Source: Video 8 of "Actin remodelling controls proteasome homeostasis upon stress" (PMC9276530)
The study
The authors use budding yeast (Saccharomyces cerevisiae, BY4741 background) to ask how cells control the translation of proteasome assembly chaperones, such as Adc17, during stress, and whether the actin cytoskeleton has a part in this.

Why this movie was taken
It is one of several live recordings following ADC17 mRNA together with an actin structure. Red is Abp1-mKate2, a marker of cortical actin patches, which are dense networks of branched actin at the plasma membrane. Cyan is PCP-GFP, a coat protein that binds PP7 stem loops placed in the ADC17 mRNA, so it labels that mRNA. No drug treatment is stated. Live cells were attached to a concanavalin A-coated dish and imaged at 30 °C on an Airyscan confocal microscope. Single merged panel, 240 frames; the printed clock runs from 00:00 to 01:59, apparently min:s, so about 0.5 s per frame. Scale bar 3 µm.

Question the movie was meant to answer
Where are the labelled ADC17 mRNA spots relative to the cortical actin patches, and how does this change, if at all, over time?

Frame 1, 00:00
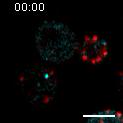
Budding yeast build cortical actin patches where endocytic vesicles form: Arp2/3 nucleates a branched network, Abp1 joins it, and the network pushes the membrane inward before coming apart. In other work Abp1 stays at a patch for roughly 10–20 s, so patches should turn over many times in this two-minute recording. ADC17 mRNA encodes a chaperone that helps assemble the proteasome's regulatory particle. The recording asks whether this mRNA stays beside patches, travels with them or moves independently.

The upper pair is probably a mother with a medium-sized bud. The bud, about 2.4 µm across, has Abp1 patches around most of its cortex, while its larger neighbour shows almost none in this plane. This is the polarity expected during bud growth, when endocytosis concentrates near sites of secretion. The neighbour's diffuse PCP-GFP is probably mostly coat protein not bound to mRNA. In the bud, a weaker PCP-GFP focus lies at the cortex in a gap between patches, close to one of them.

The lower cell has only a few scattered patches and one compact, bright PCP-GFP focus, probably one or several ADC17 mRNAs. It sits about half a micrometre from a faint Abp1 patch without clearly overlapping it; one frame cannot distinguish attachment from chance proximity.

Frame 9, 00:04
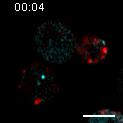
The Abp1 patches are remodelling while the ADC17 mRNA foci stay put. In the bud, patches on the side away from the mRNA focus hold for about 2.5 s and then dim, leaving the strongest Abp1 signal beside the focus. Fading fits actin coming apart after vesicle internalisation, but several patches change together, in more than one cell, so a small focus shift could contribute. The bud's PCP-GFP focus varies in brightness but keeps its cortical place, beside the neighbouring patch rather than on it.

In the lower cell, the faint patch near the bright mRNA focus is lost, yet the focus persists, shifting back and forth by only about 0.3 µm. The mRNA therefore does not need that patch's visible Abp1 to stay in this area; it may be tethered elsewhere or simply diffusing slowly. A dimmer, stationary focus nearby may be a second mRNA. At the far cortex, a strong patch now sits about 0.8 µm from the earlier one, either newly assembled or moved.

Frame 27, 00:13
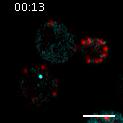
The bud keeps replacing its Abp1 patches, and a weak one forms at the ADC17 mRNA's own site. The PCP-GFP focus holds within about 0.1 µm until 00:12. From about 00:08 faint Abp1 rises there, is centred within 0.1 µm of the focus at 00:09–00:11, then weakens. A small endocytic patch probably assembled over an mRNA already in place, since the focus did not move to it, though the patch could lie above or below it. Elsewhere, patches on one side of the bud dim around 00:07–00:08 as those on the other side strengthen; by 00:13 they ring most of the cortex. These opposite changes favour local actin assembly and disassembly over a uniform focus shift. The focus nearly vanishes by 00:13 beside a newly strengthened patch. It may have left the plane, and its dimming does not show mRNA loss.

In the lower cell, the strong far patch fades within about 3 s. A weaker one appears about 0.7 µm deeper, perhaps an internalising vesicle still carrying actin. New patches assemble at other cortical sites, one roughly 0.9 µm from the bright mRNA focus, yet that focus shifts only about 0.3 µm overall. Here patch turnover and mRNA position look uncoupled. The probable mother also gains a patch on its flank, about a quarter-turn from the bud, so its endocytosis is reduced rather than absent.

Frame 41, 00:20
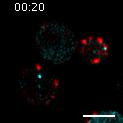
The bud's cortical endocytic actin turns over from a near-continuous ring into a few strong patches. Abp1 drops at some sites within 1–3 s while other patches persist or strengthen, as expected if neighbouring endocytic events are at different stages of actin assembly and disassembly. The patch on the flank of the probable mother also fades, by about 00:19.

A PCP-GFP focus becomes clear again in the bud between 00:17 and 00:20, at the outer cortex where a strong Abp1 patch has weakened, about 0.6 µm along the cortex from where the earlier focus was lost. It partly overlaps the remaining faint Abp1, so this ADC17 mRNA is near actin, but not on the brightest patches. It is probably the earlier focus returning to the plane after some movement, though its identity was not followed continuously.

In the lower cell, Abp1 strengthens at a cortical site about 0.4 µm from the earlier patch, probably a neighbouring endocytic site. The bright mRNA focus shifts only about 0.1 µm and stays about 0.9 µm inward, with the dimmer focus still deeper, further supporting independence from patch turnover.

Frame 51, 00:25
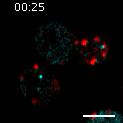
The bud keeps renewing endocytic actin at some sites while longer-lived patches persist beside them. Two strong Abp1 patches last the whole 5 s, within the usual patch lifetime. Abp1 builds on the outer cortex, and a weak patch appears by about 00:22 toward the probable mother, near where the neck should lie. The bud's PCP-GFP focus nearly disappears around 00:22–00:23, then returns by 00:24 within about 0.3 µm of its earlier position, between Abp1 patches. This fits an mRNA moving in and out of the plane near one site, though it could be a different molecule.

In the lower cell, the bright ADC17 mRNA focus moves about 0.25 µm inward and partly back while the nearest patch barely moves, so their separation grows from about 0.9 to 1.1 µm: confined motion, not co-transport. The far patch then dims abruptly at 00:25 as two others appear. Turnover could explain this, but the simultaneous changes make a focus shift plausible too.

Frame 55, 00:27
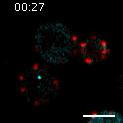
The bud is renewing its endocytic patches around an ADC17 mRNA focus that keeps its place at the outer cortex. The PCP-GFP focus dims but stays within about 0.2 µm of its earlier position, wedged between two Abp1 patches and partly overlapping their edges. The patch on one side brightens while the one on the other side becomes weaker and more irregular by 00:27, so local actin rises and falls without carrying the mRNA along. The dimming could be slight movement out of the plane.

At the bud's lower cortex, a second patch appears about 0.4 µm from an existing one at 00:26, and the two then merge into one signal; this is probably a neighbouring endocytic event, so the apparent shift need not be movement. Near the presumed neck, a faint patch strengthens within about 0.5 s and shifts about 0.4 µm.

In the lower cell, a new cortical patch assembles by 00:27, while the bright mRNA focus moves less than 0.2 µm and stays about 1 µm from its nearest strong patch, again suggesting independence.

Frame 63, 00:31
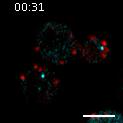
The bud takes down its endocytic actin on the side facing the neck and lower cortex while keeping it at the outer cortex. The neck-facing Abp1 patch breaks up by about 00:29 and the lower one is gone by 00:30, both fitting disassembly after internalisation, though a tilt in the focal plane could contribute.

Between the persisting outer patches, the ADC17 mRNA focus brightens from 00:28 and remains 0.4–0.5 µm from their centres, shifting only about 0.2 µm inward. It is nestled among dense patches without following one, so loose retention there and simple crowding both remain possible.

Beside the presumed neck, one patch fades as another strengthens. The probable mother also gains two clear cortical patches, so its endocytosis is not absent.

In the lower cell, two patches fade and another forms by 00:30. The bright mRNA focus shifts about 0.3 µm, mostly sideways, leaving its nearest patch about 0.7 µm away. The new patch accounts for much of that closer spacing, so this is not evidence of recruitment.

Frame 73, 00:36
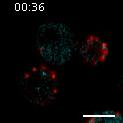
The bud renews endocytic actin across the stretch of outer cortex where its ADC17 mRNA had been sitting. The PCP-GFP focus dims from 00:32 and is no longer distinct by 00:33, as Abp1 fills the gap into a nearly continuous band that resolves into three patches by 00:36. Only weak, pale signal remains over some of this actin, too faint to call co-localised mRNA. Patches also build on the upper and lower cortex as those of the probable mother fade. Several cells change around 00:33, so a focus shift may contribute, and the mRNA may simply have left the plane.

In the lower cell, the bright mRNA focus moves nearly 0.5 µm toward the cortex by 00:35, while the dimmer focus stays nearly still, so the whole cell did not shift. It comes within about 0.5 µm of a faint Abp1 patch, its closest approach since the start, then dims sharply at 00:36. This could be chance approach or brief contact; the strong new patches on the neighbouring cortex do not draw it in.

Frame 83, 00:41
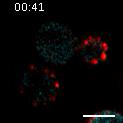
The bud swaps endocytic actin around its cortex, and neither cell's main ADC17 mRNA focus is visible in this interval. At the bud's outer cortex, the middle of three Abp1 patches is lost by 00:37 while its two neighbours persist, as expected for endocytic sites at different stages. From 00:39 patches build on the upper and lower cortex, giving a nearly continuous ring at 00:40 that resolves into separate patches by 00:41. Weak patches come and go near the presumed neck. The bud's faint PCP-GFP specks never settle into a focus.

In the lower cell, the bright mRNA focus is gone by 00:37, after its approach to the cortex. It probably left the plane; loss cannot be inferred. The dimmer focus becomes compact, holds still until about 00:40, then moves about 0.5 µm deeper by 00:41, ending roughly 1 µm from any Abp1 patch. Meanwhile a cortical patch strengthens sharply within about 1 s. This mRNA's position and its movement look independent of patch actin.

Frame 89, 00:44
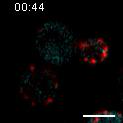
The bud regains a distinct ADC17 mRNA focus at its outer cortex while the endocytic actin on both sides persists. PCP-GFP is weakly visible between two Abp1 patches from late 00:41 and clear by 00:43; at 00:44 it lies about 0.3 µm from each patch centre, partly overlapping their edges. This is close to the site where the earlier focus was lost, favouring an mRNA retained there and drifting out of plane, though a different molecule could have arrived. Crowding of patches still makes chance proximity possible.

At the lower cortex, one patch elongates from 00:42 and resolves into two about 0.65 µm apart, probably neighbouring endocytic sites. The neck-facing patch strengthens, then becomes diffuse, as if disassembling or leaving focus.

In the lower cell, the strong patch collapses after 00:43 while another strengthens about 1.5 µm along the cortex. The remaining mRNA focus flickers but shifts only about 0.1 µm, staying roughly 1 µm from patches. Its position again ignores their turnover, unlike the bud's closer association.

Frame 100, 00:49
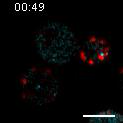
The bud keeps its ADC17 mRNA focus within a stretch of outer cortex where endocytic actin is continually rebuilt. The PCP-GFP focus fades into the pale, broad Abp1 signal around 00:46, returns by 00:47, and ends about 0.3 µm from the centre of a bright patch, overlapping its edge. Both lie about 0.35 µm from their 00:44 positions, the first hint of shared movement. However, other bud patches also shift about 0.2–0.3 µm at the last step, so a tilt or drift of the bud could explain part of this; it is not evidence of co-transport. Near the neck, diffuse Abp1 condenses by about 00:46, and a strong elongated patch stands on that side by 00:49, probably new or merged endocytic sites.

In the lower cell, the mRNA focus moves about 0.4 µm toward the cell centre by 00:46, then barely moves. A cortical patch persists to 00:48 and is lost by 00:49 as another strengthens about 1.4 µm from the mRNA, which does not follow either.

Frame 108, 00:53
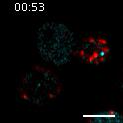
The bud's ADC17 mRNA holds its site at the outer cortex while the endocytic actin beside it is rearranged. Its PCP-GFP focus fades against the edge of the strong Abp1 patch by 00:51–00:52, returns by 00:53 and ends bright, less than 0.1 µm from where it was at 00:49. Between 00:52 and 00:53 the main Abp1 signal shifts about 0.4 µm inward, leaving it about 0.65 µm from the mRNA. This fits an internalising vesicle still carrying actin, although one patch may have faded as another assembled. Either way the mRNA does not follow, which weakens my earlier hint of shared movement. It now sits between patches, roughly 0.5 µm from the nearest centres, so retention at this cortical region fits better than attachment to one patch.

Elsewhere in the bud, the elongated neck-facing patch spreads along the lower cortex at 00:51 and resolves into separate patches, probably neighbouring endocytic sites.

In the lower cell, one patch fades by late 00:51 as others strengthen, yet its mRNA shifts only about 0.15 µm, staying well over 1 µm from the strong patches.

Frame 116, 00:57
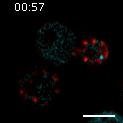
Endocytic actin now assembles at or beside two ADC17 mRNA foci, the closest association so far. In the bud, the inner patch persists rather than carrying the mRNA away. By 00:55 the outer-cortex PCP-GFP focus coincides with strong Abp1, which dominates at 00:56 and then breaks up by 00:57. A distinct mRNA focus is visible again at 00:57, about 0.35 µm from its 00:53 position and roughly 0.5 µm from the nearest patches. Probably a patch formed and came apart around a locally retained mRNA, but patches above or below could also appear to overlap it.

In the lower cell, a second focus brightens near the cortex at 00:54, before Abp1 strengthens about 0.3 µm away by late 00:55. It moves only about 0.1 µm until 00:56, then both signals fade. Independence in this cell therefore describes the deeper mRNA, which also fades by 00:57, better than every mRNA. Simultaneous changes after 00:56 suggest a focus shift, so these losses do not show detachment or decay.

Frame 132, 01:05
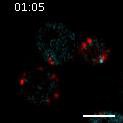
The bud keeps its ADC17 mRNA at the outer cortex while the endocytic actin around it is rebuilt, in one of the longest stretches in which this focus stays visible. The PCP-GFP focus brightens to a compact peak by 01:03–01:04 and ends about 0.35 µm further along the cortex. Beside it, a long Abp1 band resolves into separate patches by 01:01; the patch farther from the mRNA is weak or gone by 01:05, while nearer actin persists about half a micrometre away, its edge overlapping the focus. This again fits regional retention, perhaps near actin, rather than attachment to one patch. The brightening probably reflects better focus, not more mRNA.

In the lower cell, a focus flickers on at 01:00, nearly a micrometre from the nearest clear patch, and again at 01:03–01:04, about 0.7 µm from one. The deeper focus also reappears close to its old site, so its fading at 00:57 was not loss.

At 01:05 Abp1 strengthens at one lower-cell patch and at the probable mother's cortex as the neck-side signal fades, so a focus shift may contribute.

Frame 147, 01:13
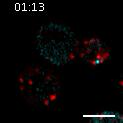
The bud keeps its ADC17 mRNA within a strip of outer cortex full of endocytic actin, and the mRNA moves along it without following a patch. The PCP-GFP focus blends into broad, pale Abp1 around 01:07–01:08, reappears at 01:09 at the same site, then brightens and holds within about 0.1 µm, its edge overlapping Abp1, until 01:12. In the final half second it shifts about 0.3 µm toward the neck side, while the strong patch that built up beside it barely moves, so the bud as a whole did not drift. By 01:13 patches flank the mRNA, their centres 0.35–0.5 µm away. Local retention with some mobility fits; crowding remains an alternative.

Near the neck, a patch assembles in place between 01:09 and 01:10 and persists, while the bud's upper patches fade at different times, consistent with staggered endocytosis.

In the lower cell, a second PCP-GFP focus is clear at 01:10–01:12, stationary about 0.7 µm from its nearest patch. It vanishes at 01:13, in the same step as the bud's mRNA shift, while several patches there are replaced at once. A small change of plane is therefore plausible, and could account for part of that shift. The dim deeper focus stays away from patches.

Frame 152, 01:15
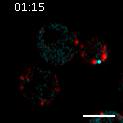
The bud's ADC17 mRNA stays at its outer-cortex site while the endocytic actin beside it is remodelled. The small Abp1 patch on one flank is lost by 01:14, and the two larger patches nearby blur into one signal that condenses into a strong patch about 0.7 µm from the mRNA. Disassembly of one patch as its neighbour grows could explain this, though movement is possible. On the neck-facing flank, the patch dims and then strengthens again, but the PCP-GFP focus stays bright and shifts only about 0.15 µm, ending roughly 0.5 µm from its centre. Losing one immediate neighbour does not displace the mRNA, again favouring regional retention over attachment to a single patch.

A patch on the bud's upper cortex builds by 01:14 and fades by the end of 01:15, as Abp1 strengthens near the neck. In the lower cell most patches weaken together, so a focus shift may contribute, and no mRNA focus is distinct enough to follow.

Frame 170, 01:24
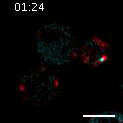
The bud's ADC17 mRNA outlives one neighbouring endocytic patch, then moves onto another. Until 01:20 the PCP-GFP focus keeps its cortical site, apart from a dim moment at 01:17 when it swings about 0.35 µm toward the neck-facing Abp1 patch and then returns. That patch weakens, spreads and is lost by 01:21, and the strong outer-cortex patch gives way to a diffuse band, from which a compact patch stands out by 01:21.

The mRNA is very dim or absent at 01:21–01:22 but is clear at 01:23 near its old site, about 0.6 µm from the new patch. Within half a second it moves about 0.45 µm and largely overlaps that patch, their centres about 0.15 µm apart; by 01:24 it has backed off to roughly 0.3 µm. The patch barely shifts throughout. Actin was there first and the mRNA came to it: brief capture or chance diffusion is possible, but they are not travelling together.

In the lower cell, a strong patch slides about 1 µm along the cortex from 01:23 to 01:24, in successive small steps and at roughly 0.65 µm/s, so it is moving rather than being replaced. It may be an internalised vesicle still carrying actin and riding a cable, the route most endocytic patches take inward in other work (PMC8628263), though cables are unlabelled here. No mRNA focus is distinct in that cell.

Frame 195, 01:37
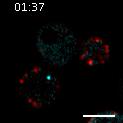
The bud's ADC17 mRNA outlasts the endocytic patch it had just approached. That Abp1 patch is nearly gone by 01:28, as expected when actin comes apart after internalisation, but the PCP-GFP focus stays bright and shifts only about 0.1 µm, so it does not depend on that patch. At 01:29 it fades abruptly; at 01:30–01:31 it is a weak, pale spot overlapping Abp1, and then no distinct focus remains as patches there join into a continuous band. By 01:37 that band has given way to separate patches without revealing the mRNA. It probably left the plane; loss or decay cannot be inferred.

In the lower cell, the strong patch facing the bud is lost by 01:30 as others later assemble elsewhere. A compact, bright mRNA focus appears inside the cell at 01:30, fades within about a second, and stands at the same site, within about 0.1 µm, at 01:37, over 1 µm from any clear Abp1 patch. Both appearances coincide with abrupt changes of patch pattern in both cells, at 01:29–01:30 and at 01:37, so an mRNA held at one place while the imaged plane shifts is likelier than new synthesis. It also makes a change of plane the likely reason for the bud's sudden fading. Patch proximity is not required for a bright mRNA focus.

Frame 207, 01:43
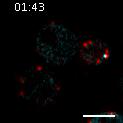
The bud's ADC17 mRNA and endocytic actin now overlap at the outer cortex, the clearest coincidence since 01:23. A weak PCP-GFP spot returns there at 01:38 and stays among patches; by 01:41 it is bright and overlaps the edge of an elongated Abp1 patch, dims at 01:42, and at 01:43 is bright again and merges with strong Abp1, their centres only about 0.15 µm apart. The spot stayed within about 0.4 µm as nearby patches changed, so actin probably assembled around or close to a locally retained mRNA. Overlap in one plane does not prove binding.

In the lower cell, the bright mRNA travels about 0.75 µm toward the cortex from 01:37 to 01:40, more directional than its earlier jitter. An Abp1 patch strengthens there by 01:40, about 0.45 µm from it. By 01:43 the mRNA has drawn back to nearly 1 µm and become very dim, while the patch barely moves. A brief approach without capture fits, though diffusion could produce this path; the dimming probably reflects leaving the plane.

The bud's strong lower patch is almost lost by 01:43, as expected for actin disassembly.

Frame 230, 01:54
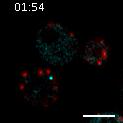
The bud's ADC17 mRNA now roams along the outer cortex while staying within about half a micrometre of endocytic actin. The PCP-GFP focus moves about 0.5 µm toward the lower cortex by 01:47, overlapping Abp1 for most of the way, but the strong patch it left stays behind at 01:45, so this is not clear co-transport. At 01:48 it swings inward, about 0.45 µm clear of the local patch, then returns by 01:49 to overlap Abp1 again and shifts about 0.4 µm upward by 01:52 while Abp1 stays below it. Partners change and the mRNA slides past patches, so corralling in an actin-rich region fits better than fixed attachment. By 01:54 a strong Abp1 patch lies near its last site and no focus is visible; it may have left the plane.

In the lower cell, an mRNA focus brightens at 01:45, consistent with the 01:43 dimming being loss of focus. It drifts along beneath the cortex and meets weak Abp1 at 01:47, where a small Abp1 spot is centred on it for under a second beside a stronger patch. It then dims and spreads around 01:50 and is compact again by 01:54, otherwise staying about 0.5–0.7 µm from the nearest Abp1. This contact is brief and does not hold the mRNA.

Both neck-facing bud patches vanish by 01:54 as several lower-cell patches strengthen, so a focus shift may add to turnover.

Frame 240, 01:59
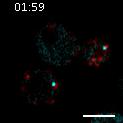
Both cells end with an ADC17 mRNA focus against endocytic actin. In the lower cell, the mRNA stays within about 0.2 µm until 01:57 while patches beside it fade, then moves roughly 0.4–0.5 µm along the cortex by 01:58. Faint Abp1 already marked that region; the PCP-GFP focus overlaps Abp1 at 01:58, and by 01:59 a stronger patch lies on its cortical side, about 0.25 µm away. Arrival near a growing patch fits transient capture, but chance diffusion remains possible.

In the bud, the strong outer patch breaks up from 01:56 as lower-cortex patches rearrange. An mRNA focus reappears by 01:58, about half a micrometre along the outer cortex from where it was lost at 01:52, and partly overlaps Abp1 through 01:59. It is probably the same mRNA returning to the plane.

Across the recording, the bud's mRNA stays largely among patches while individual ones turn over, whereas the lower cell's foci range from patch contact to over 1 µm away. This favours intermittent association with actin-rich cortex over stable attachment or co-transport; binding and translation were not measured.

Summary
Budding yeast assemble branched actin at endocytic sites and take it apart within seconds to tens of seconds, so Abp1 patches form a constantly renewed cortical landscape through which ADC17 mRNA moves. The bud, smaller than its presumed mother, kept dense patches throughout, as expected for polarised growth; the mother had few, mostly near the neck. The bud's mRNA focus appeared repeatedly at the periphery among these patches: in gaps (00:00, 00:27), overlapping Abp1 (00:10, 00:56, 01:23, 01:43) and flanked by two patches (01:15). Patches beside it came apart without displacing it (01:14, 01:28).

The bud focus ranged almost 2 µm along the cortex between 00:00 and 01:15, and by 01:59 lay most of the way back. In the lower cell, foci stayed up to and over 1 µm from patches for long periods, approached one around 00:35 and 01:40, touched Abp1 briefly at 00:56 and 01:47, and ended against a patch at 01:58–01:59. Foci often vanished and returned, probably by leaving the plane; several of these changes came with abrupt changes of patch pattern in both cells (00:57, 01:13, 01:29, 01:37).

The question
The movie answers this partly. ADC17 mRNA foci are often beside Abp1 patches and sometimes on them. In the bud the focus lay within half a micrometre of a patch centre in about 85% of the frames where it was bright enough to track, and within 0.15 µm in about a quarter. Its typical distance, 0.35 µm, is no smaller than when the same mRNA positions are compared with patches from other times (0.36 µm). Close coincidence is only modestly more frequent (25% against about 14%), so most proximity follows from its staying in a patch-rich stretch of cortex. In the lower cell the distance varies from over 1 µm (00:41, 01:37) to contact (01:59). Contacts are intermittent, and I saw no convincing co-transport. Only one plane is shown, identity is lost in gaps, and neither binding nor translation was measured.

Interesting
First, the upper pair shows a distinct mRNA focus only in the bud. ADC17 mRNA might be delivered or retained there, possibly by Myo4–She transport. Confidence is low, with one pair and one plane. Counting mRNAs by single-molecule FISH through whole mother–bud pairs, with and without She2 or Myo4, would test it.

Second, the bud focus travels far but remains peripheral, about 0.9–1.3 µm from the centre of a bud about 1.25 µm in radius. Diffuse PCP-GFP is nearly absent from the bud's centre, so a large vacuole probably leaves only a thin rim of cytoplasm and keeps any mRNA near patches. Actin cables, which are unlabelled here, could also hold it: in later work ADC17 mRNA that is not recruited to patches stays largely on cables (PMC10792233). Confidence is moderate for the path, low for the cause. Fast volumetric tracking with vacuole and cable markers, then latrunculin or CK-666, would separate these.

Third, Abp1 sometimes rises at a site already holding an mRNA (bud 00:09–00:11 and 00:54–00:56, lower cell 00:54–00:56), although at 01:23 the mRNA came to existing actin. In later work the early endocytic protein Ede1 recruits this mRNA to patches during stress (PMC10792233), so mRNA might wait at a young site before its actin appears. Confidence is low, because a crowded cortex would give the same order by chance. Imaging Ede1, Abp1 and the mRNA together, with and without Ede1's phase-separating region and against randomised positions, would test it.

